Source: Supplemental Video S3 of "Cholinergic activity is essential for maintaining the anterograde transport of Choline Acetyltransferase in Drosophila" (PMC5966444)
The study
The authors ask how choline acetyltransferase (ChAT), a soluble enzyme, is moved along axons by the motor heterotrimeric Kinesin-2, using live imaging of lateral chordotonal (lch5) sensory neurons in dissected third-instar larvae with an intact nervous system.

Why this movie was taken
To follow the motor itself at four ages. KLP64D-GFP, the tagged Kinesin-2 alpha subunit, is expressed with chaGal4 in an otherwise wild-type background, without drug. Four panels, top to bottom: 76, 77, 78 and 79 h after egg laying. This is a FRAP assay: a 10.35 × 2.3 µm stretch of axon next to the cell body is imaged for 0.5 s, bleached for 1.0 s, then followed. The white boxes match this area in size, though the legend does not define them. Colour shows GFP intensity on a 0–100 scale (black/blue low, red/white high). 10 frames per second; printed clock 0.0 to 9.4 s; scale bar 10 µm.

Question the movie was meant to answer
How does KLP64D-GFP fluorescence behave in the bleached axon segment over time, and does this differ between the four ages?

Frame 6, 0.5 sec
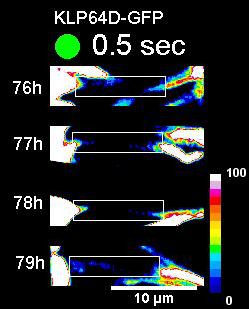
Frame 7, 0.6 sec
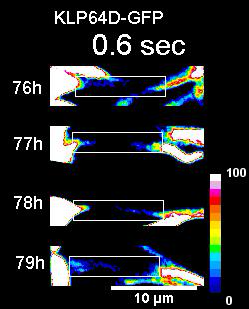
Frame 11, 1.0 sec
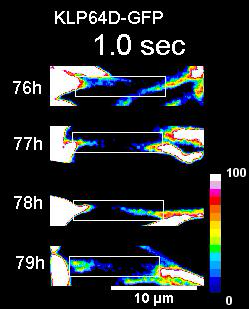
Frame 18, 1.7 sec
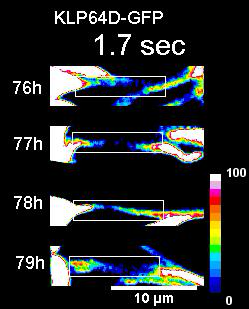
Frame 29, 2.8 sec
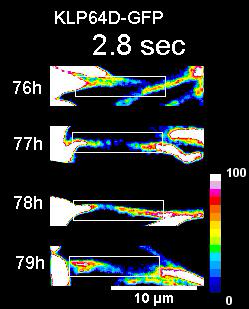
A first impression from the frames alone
At 78 h the dimmer distal side refills the axon further than the saturated soma does. Seen: the distal strand fills more than half of the segment by 1.7 s. The soma wedge next to a saturated cell body advances little, and the last gap closes about 4 µm from the soma. At 76 and 79 h the soma side contributes more. Known: with uniform diffusivity and axon calibre, the larger, brighter reservoir should push the meeting point away from itself, and Kinesin-2 steps away from the soma. Inference: the reversed asymmetry could mean restricted exit from the soma cone, a narrow or slow stretch near the soma, feeding from the saturated process that meets the axon at the distal box edge, or an inward-moving motor fraction. The notes treat distal entry as ordinary diffusion and do not explain why it wins here. Uneven bleaching, with a shallower distal bleach, is a serious alternative.

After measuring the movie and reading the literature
One axon refills mostly from its far end
In one of four fly sensory axons filmed, a bleached stretch refilled further from its far end than from the cell body; uneven mobility along that single axon describes this better than inward motor movement, but the cause is untested.

The tests that would settle the cause, unsaturated data, free GFP and more axons, cannot be run from these movies. What follows concerns one axon of four.

Kinesin-2 walks away from the cell body, so a bleached axon beside a brilliant soma might be expected to refill mainly from the soma. In the 78 h axon it does not. By 1.7 s the faint distal front is 6.2 um into the 10.35 um box and the soma front 3.9 um, from starts of 1.8 and 1.7 um. The last gap sits 3.8 um from the soma and stays there. At 76 and 79 h it is beyond the middle, at 0.66 and 0.64 of the box. By half-box mean, though, the soma half is not behind (6.1 against 5.5 levels).

One part of the first description fails. The distal source cannot be called dimmer: a saturated process touches the axon at the distal edge, and the bleached stretch ends brighter than the thin strand beyond it. Both ends are clipped, so the reservoirs cannot be ranked.

Using intensities measured inside the box, a single diffusivity puts the gap at 5.2-5.9 um. Two zones, about 0.4 um2/s near the soma and 7 um2/s beyond 5.7 um, fit best (mse 0.12), ahead of inward drift (0.20), an in-place distal source (0.33) and uniform diffusion (1.5). Calibre correction leaves the step, and synthetic uniform diffusion with dips, clipping or hidden residue did not reproduce it. Drift keeps some weight: synthetic drift also fixes the gap near 3.8 um, and no model reaches the noise floor. When drift was true, however, the drift model won clearly.

Two zones also fit best in the other three panels, in differing order. Across 16 FRAP panels soma-side gaps occur in two, this one and GFP-ChAT at 76 h, and in none of three other 78 h panels. Structure peculiar to each axon is the economical reading; thinning, obstruction, overlap and out-of-plane supply are not separated.

The paper reports fronts from both ends at similar speeds. Its 78 h kymograph has a brighter proximal half, and Fig. 4 does not split KLP64D recovery by end. Kinesin-1 diffuses at 4.08 um2/s in neurites, and a proximal barrier is known for membrane proteins in Drosophila sensory axons. A cytosolic slow zone for Kinesin-2 would be new, but one saturated axon cannot establish it.

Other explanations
1. Inward-moving motor fraction (about 0.13). For: D 1.4 with v -2.1 um/s fits much better than D alone (0.20 against 1.50), and synthetic drift data also give a gap that stays at 3.7-4.0 um, so the pinned gap does not count against drift. Against: two zones fit better, while on truly drifting synthetic data drift won clearly (0.012 against 0.086). The proximal zone fitted alone needs almost no drift (-0.07 to -0.14), although the distal zone fitted alone does favour -1.4 to -1.8. Fitted speed exceeds the paper's retrograde front speed of 1.09 um/s.

2. Uneven, shallower distal bleach (about 0.1). For: faint distal signal well inside the box by frames 7-9. Against: the middle and most of the distal box are at 0 in frame 6; hidden residue did not produce the step in synthetic data. Out-of-plane residue not excluded.

3. A true exit restriction near the soma (about 0.1; a special case of the best class in mechanism, listed separately). For: proximal D 0.4 is the lowest of 16 proximal halves (others 1-15). Against: 1 of 4 axons for this protein; no free-GFP control.

4. Stronger distal reservoir with uniform D (about 0.05). For: both ends clipped. Against: measured intensities inside the box are the boundary, yet the gap is misplaced by 1.5-2 um.

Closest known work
PMC5966444 (source, opened): same protein, neuron and assay; bidirectional fronts at similar speed; does not note this distal advantage or the fixed gap.

PMC3786890 (nearest other, opened in passages): FRAP of tagged kinesin-1 in neurites, D 4.08 +/- 0.46 um2/s, like an inert protein; retrograde motors play no major role in return. Same: soluble kinesin diffuses in neurites. Differs: kinesin-1, mid-neurite of CAD cells, no proximal asymmetry. Distal D here (about 7) is of that order; proximal D (0.4) about tenfold lower.

PMC5135030 (opened in passages): FRAP in Drosophila ddaE neurons shows an Ank2-dependent plasma-membrane diffusion barrier in the proximal axon. Same: slow recovery near the soma in a larval sensory axon. Differs: membrane protein, not a cytosolic motor.

PMC12114523 (search result only, not opened): local calibre variation in sensory axons.

Left as new: only one axon's soma-side gap for a soluble Kinesin-2 subunit.

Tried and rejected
Rejected: uniform D with unequal ends (gap misplaced); visible calibre alone; hidden offset or residue; a general 78 h effect (0 of 3 other 78 h panels, a check, other protein). Disfavoured, not excluded: drift and pure in-place source. My own argument that a fixed gap rules out drift was tested and failed, so it was dropped. The first printout covered the 79 h panel by mistake and was not used. Cannot be run here: raw unsaturated intensities, bleach depth, free GFP, more 78 h KLP64D-GFP axons.

